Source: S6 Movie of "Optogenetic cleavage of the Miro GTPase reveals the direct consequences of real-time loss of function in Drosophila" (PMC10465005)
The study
Miro is a mitochondrial GTPase that links mitochondria to motor proteins. The authors built Split-Miro, a two-part version designed to come apart under blue light, and use it to test what Miro does in cultured fly cells and living flies.

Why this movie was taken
It is part of the in vivo test, in wing neurons of adult flies (2 days old in the matching figure) imaged in place. GFP-labelled mitochondria appear bright on black. Top panel: neurons expressing wild-type Miro, which blue light cannot cleave (control). Bottom panel: neurons expressing Split-Miro. Both are in a miro+/- background. The 488-nm imaging light also serves as the cleaving light. Each panel shows a 30-µm axonal tract; the white lines are not explained. The caption mentions periods after 1 and 5 min of blue light, each movie covering 30 s of real time. How these are arranged in the file, and the frame interval, are unsure; no clock or scale bar is visible in the frames seen.

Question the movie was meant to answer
How do mitochondria behave in these axons under blue light, and does this differ between the two genotypes or over time?

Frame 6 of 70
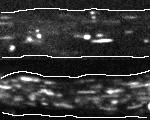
Sensory axons in the fly wing run together in a nerve toward the thorax, and they depend on mitochondria delivered along their microtubules for local ATP supply and calcium buffering. Miro sits in the outer mitochondrial membrane and, through the adaptor Milton (TRAK), recruits kinesin for travel away from the cell body and dynein for the return. In Split-Miro, blue light should separate Miro's motor-linking portion from its membrane anchor, so mitochondria should lose their drive within minutes, while those carrying intact wild-type Miro keep moving.

At this point both sets of axons hold discrete mitochondria, mostly aligned with the nerve and spread across its width, probably in several neighbouring axons within the traced borders. The wild-type Miro tract has a sparse population of compact, rounded organelles plus one long rod; the Split-Miro tract is crowded with elongated, overlapping mitochondria. That contrast cannot yet be credited to cleavage: it may reflect how many axons are labelled, the focal plane, GFP level or pre-existing mitochondrial content. Faint streaks are probably out-of-focus mitochondria. Because imaging itself triggers cleavage, Split-Miro may already be coming apart, but one frame cannot show which mitochondria are moving.

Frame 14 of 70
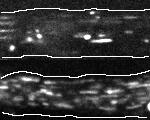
Transport is active in only a few mitochondria of the wild-type Miro axons, while most stay docked. Near the upper edge, a faint elongated mitochondrion runs about 7 µm at roughly 0.8 µm/s, passing a small one, probably in a neighbouring axon. That small mitochondrion slides nearly 1 µm the same way from its stationary neighbour, mostly late; the small one above the long rod shifts about half as far. A mitochondrion also appears at the left end of the tract, probably entering along a microtubule, though a rise into focus could look similar. The large round organelles and the rod barely move, as expected if anchoring or balanced motors hold them between runs.

Split-Miro mitochondria are mostly stationary too, but not frozen. A diffuse, elongated one along the upper side, probably just out of focus, advances roughly 4 µm, far more than the nerve itself drifts. One at the left end withdraws about half a micrometre and the central rod creeps about as far the other way. Some motor attachment therefore probably remains. Neither genotype shows a clear loss of motility yet, and run direction relative to the cell body is unknown.

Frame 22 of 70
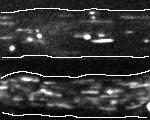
Wild-type Miro axons now show a sustained run. The mitochondrion that entered at the left end advances about 3.4 µm farther in one direction, fairly steadily, past docked neighbours, which supports motor-driven entry over a rise into focus. The faint runner near the upper edge travels another 5-6 µm the same way and leaves the tract. The small mitochondrion it passed reverses and returns about 1 µm to lie beside its neighbour, as expected if kinesin and dynein can both engage one organelle, although such switching is rare in wing axons (PMC4732301). The round mitochondria stay anchored.

Split-Miro mitochondria also keep moving. The diffuse elongated one along the upper side advances about 4 µm more at roughly 0.5 µm/s, a run comparable to the wild-type one. Low in the tract, a small mitochondrion moves about 1.2 µm up to a longer rod while a dimmer one follows by nearly 2 µm; the first meets the rod, though contact or overlap between axons is as likely as fusion. The central rod creeps about 0.3 µm. Incompletely cleaved Split-Miro, the remaining wild-type copy or a Miro-independent link could sustain this, so no clear genotype difference in long runs has emerged.

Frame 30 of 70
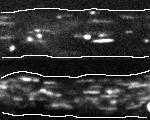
Wild-type Miro now supports both travel directions at once, as expected if kinesin-led and dynein-led cargos share the nerve. The small mitochondrion beside its docked neighbour at the upper edge leaves again, covering nearly 8 µm in about six seconds, with peaks well over 1 µm/s. It then steps back just under 1 µm and stops about 7 µm out, so the direction of pull is probably still contested after a long run. The elongated mitochondrion that entered from the left hesitates briefly, then advances about 3.6 µm in all the opposite way. It slides past a small stationary mitochondrion without carrying it along, suggesting a separate track or neighbouring axon rather than fusion.

Split-Miro axons also keep traffic going. The diffuse elongated mitochondrion advances roughly 4 µm more before it can no longer be followed, completing about 12 µm since the recording began. A small mitochondrion beneath the central rod and the one low in the tract each slide almost 1 µm the same way, while another near the right end moves about 2 µm in the opposite direction. The central rod creeps about 0.4 µm. Split-Miro therefore still permits long and two-way transport, as incomplete cleavage or another motor link would allow.

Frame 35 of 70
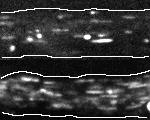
Wild-type Miro axons keep one processive run going: the elongated mitochondrion that entered from the left travels about 3.7 µm more in the same direction, at about 0.7 µm/s and somewhat faster than before. It is now well clear of the small docked mitochondrion, which stayed put, so the two did pass without fusing. A second, fainter mitochondrion enters from the same end and covers nearly 5 µm at about 1 µm/s. Such runs fit one motor type staying engaged through Miro and Milton. The small mitochondrion that made the earlier burst has paused, shifting by only about 0.2 µm, and the large round mitochondria remain docked.

In Split-Miro axons, transport also continues in both directions. A small mitochondrion near the upper edge runs nearly 5 µm toward the left end, mostly late, at about 1 µm/s, while another enters from that end and moves about 3 µm inward. The one beneath the central rod advances about 1.2 µm and the rod itself about 0.6 µm, mostly early. Tissue drift cannot account for movement this large and two-way, so motor pull survives in this first minute of blue light. Without a pre-light baseline, an early effect of cleavage cannot be read from this pair.

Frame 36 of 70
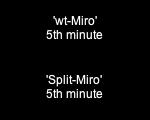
No axons are visible here: the recording breaks between its first-minute and fifth-minute segments, so the interval shows no mitochondrial behaviour. The movements described so far therefore belong to the first minute of blue light, when both genotypes carried mitochondria over long distances in both directions. That segment's thirty frames match the stated 30 s, so the long wild-type run averaged about 0.5 µm/s and the fastest bursts exceeded 1 µm/s; earlier work in wing axons reports mitochondrial velocities of up to 1 µm/s (PMC4732301).

Split-Miro may have been only partly cleaved then, although in the authors' cultured cells its motor-linking part leaves the mitochondria within seconds of a light pulse. The unseen minutes give mitochondria time to lose motors that were already engaged, although the remaining endogenous copy could still support some transport. If cleavage is limiting, Split-Miro mitochondria should now move less than they did at first, while wild-type ones keep running. A similar decline in both would instead suggest light damage or failing tissue. Individual mitochondria cannot safely be followed across this gap, so motility must be compared between populations.

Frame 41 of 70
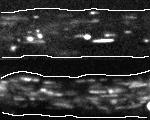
Both sets of axons still hold well-populated, nerve-aligned mitochondria in the fifth minute of blue light, so neither genotype has lost or visibly collapsed its mitochondrial pool. Wild-type Miro axons again contain large round mitochondria and a long rod, much like those docked earlier; if these are the same organelles, they have stayed anchored for minutes. Split-Miro axons remain crowded with elongated mitochondria, without wholesale rounding.

That differs from the authors' cultured fly cells, where cleaving Split-Miro rounds and gathers the mitochondria within minutes while wild-type Miro cells largely keep theirs. Axonal mitochondria may resist this because docking, crowding and the narrow axon hold them in place, or because the remaining endogenous Miro suffices; both are guesses. Preserved shape and distribution therefore do not rule out cleavage, and lost movement is the more direct thing to look for. This is the first view of the axons after the break, so it gives starting positions only; whether Split-Miro mitochondria have slowed is still open.

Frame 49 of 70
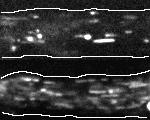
Most mitochondria in both genotypes hold their places early in the fifth minute, but each nerve still carries a few small, fast ones. In Split-Miro, the elongated mitochondria keep their positions and the earlier creep of the central rod is not evident. Yet a small, dim mitochondrion enters at the left end near the upper side and runs nearly 6 µm at about 0.7 µm/s, past the docked ones. Another, near the right end, travels about 3.5 µm the same way and leaves. Light has therefore not abolished directed transport, whether the motors are held by uncleaved Split-Miro, endogenous Miro or another adaptor.

Wild-type Miro axons behave similarly. Their round mitochondria remain docked and the long rod shifts by less than 0.2 µm, but a faint elongated mitochondrion near the upper edge advances about 3.5 µm. Farther along, a faint one moves about 3 µm one way before it, or one crossing it, heads more than 2 µm back. Signal also strengthens late at the left end, possibly a mitochondrion coming into focus. So far the contrast lies in the larger mitochondria, which have quietened in Split-Miro, rather than in the small fast ones.

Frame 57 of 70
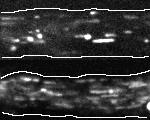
Wild-type Miro axons hold most of their mitochondria while small ones pass through. Near the upper edge, the faint elongated mitochondrion slides nearly 3 µm, past a docked one beside which it briefly looks like an extension. A second faint mitochondrion enters at the left end and covers about 6 µm at roughly 0.75 µm/s, and one farther along runs about 5 µm and leaves the tract. Near the left end, two small mitochondria approach, separate slightly and approach again, forming one brighter body with a faint tail. Weak or opposed motor pulls could cause this hesitation; contact or overlap is as plausible as fusion. The large round organelles stay put.

Split-Miro axons also sustain a long run: the small mitochondrion from the left end advances another 6-7 µm at about 0.8 µm/s. A second one enters from the right end and moves about 2 µm the opposite way, and a dim one low in the tract creeps about 1 µm. The large elongated mitochondria shift by 0.2 µm at most. Cleavage may thus have quieted them while leaving a few small cargos attached to motors, through residual Miro or a Miro-independent link.

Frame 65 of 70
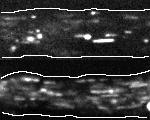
Wild-type Miro axons are transporting over both long and short distances, which argues against tissue failure. The two faint mitochondria running along the upper side each advance another 5-6 µm. Near the left end, the brighter body stretches toward the neighbouring round, docked mitochondrion, and most of its signal shifts about 2 µm onto that organelle, leaving a small dim mitochondrion behind. The earlier joining was therefore probably overlap rather than fusion, and whether the mover fuses with the docked one or only lies over it is unresolved. A faint mitochondrion beneath the round pair withdraws nearly 1 µm the opposite way.

In Split-Miro axons, the small mitochondrion on the upper side speeds up, covering nearly 8 µm at about 1 µm/s. The one that entered from the right end travels about 8 µm the other way at well over 1 µm/s before it is lost, so both run directions survive, probably on separate tracks because the two pass at different depths of the nerve's width. The dim one low in the tract advances about 1.5 µm, then stops. The large mitochondria stay in place, although the gap between the central rod and its bright neighbour keeps filling. Transport by a few small organelles has clearly not been lost.

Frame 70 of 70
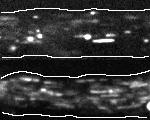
Wild-type Miro axons are still transporting as the recording ends. The two faint mitochondria on the upper side advance about 3 and 2 µm more, the second slowing, so each has run roughly 14-15 µm within the fifth-minute segment. Near the upper edge, a faint elongated mitochondrion slides about 2 µm the opposite way, toward and probably past the left end, mostly mid-interval, though it is dim enough that a focus change could contribute. The small mitochondrion beside its path only jitters, so bulk drift does not explain the slide. The round mitochondria and the long rod stay docked.

Split-Miro's small runner advances another 4.4 µm and has now crossed about 24 µm in 29 s, at a mean of 0.8 µm/s, while the large mitochondria shift by about 0.3 µm at most. Across the fifth-minute segment the large Split-Miro organelles creep much less than in the first, whereas wild-type activity fell little. That selective quieting fits partial loss of the motor link. The persisting fast runs show that Split-Miro axons still have working motors and tracks, and some cargo attachment, so this pair shows reduced rather than abolished transport.

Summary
Wing axons keep most of their mitochondria docked and move a few along microtubules. In the first minute of blue light (frames 6–35), both genotypes transported in both directions. With wild-type Miro, one mitochondrion ran about 11 µm past docked neighbours at about 0.5 µm/s (frames 14–35), a faint one crossed half the tract (frames 6–23), and another reversed, burst nearly 8 µm and paused (frames 22–35). Split-Miro axons carried a diffuse mitochondrion about 12 µm (frames 6–28), a small one nearly 5 µm the other way (frames 30–35), and several that crept 1–3 µm.

In the fifth minute (frames 41–70), two faint wild-type mitochondria ran 14–15 µm each. The large Split-Miro mitochondria shifted by about 0.3 µm at most, but a small one crossed about 24 µm (frames 41–70) and another ran about 10 µm in the opposite direction (frames 55–63). Mitochondria persisted without collapse or rounding, unlike those in the authors' Split-Miro cultured cells under blue light.

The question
Partly. Most mitochondria stay still under blue light in both genotypes, and long runs occur in both at both times. What differs is the overall level over time: the share of the Split-Miro tract whose signal changes beyond frame noise falls about six-fold, from 46% to 7%, against 15% to 9% for wild-type Miro. Fewer Split-Miro organelles creep, while a few small ones still run fast. This fits partial loss of the motor link, not a block. Endogenous Miro, incomplete cleavage or other adaptors could sustain the rest; mouse fibroblasts without Miro keep about 30% of microtubule-dependent runs (PMC5793800). However, there is no view before light, each genotype has one tract, and the crowded, partly out-of-focus Split-Miro tract makes its first-minute change easier to see. Overexpressing Miro can itself suppress wing transport (PMC4732301). Replicates scoring each run are needed.

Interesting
1. The large round wild-type mitochondria and long rod occupy nearly the same sites in frames 6, 30, 57 and 70. They may be stably anchored, perhaps by a syntaphilin-like or actin-based tether. Persistence is likely; mechanism is a guess. Test: photoactivate single mitochondria to confirm identity, then disrupt actin or microtubules.

2. The central Split-Miro rod advances about 1.8 µm in the first minute, then lies against a bright neighbour with almost no movement as the gap fills (frames 41–65). It may have lost its drive, or been stopped or captured by contact. Identity across the gap is moderately sure; cause is unknown. Test: follow it continuously, with photoactivatable matrix GFP to detect fusion.

3. One small Split-Miro mitochondrion runs almost the whole tract in the fifth minute, speeding up from about 0.7 to 1 µm/s (frames 41–70), while larger neighbours stay still. Small organelles may need fewer motor links, or this one may carry endogenous Miro. The run is sure; the cause is a guess. Test: repeat in axons lacking endogenous Miro, scoring runs by organelle size.

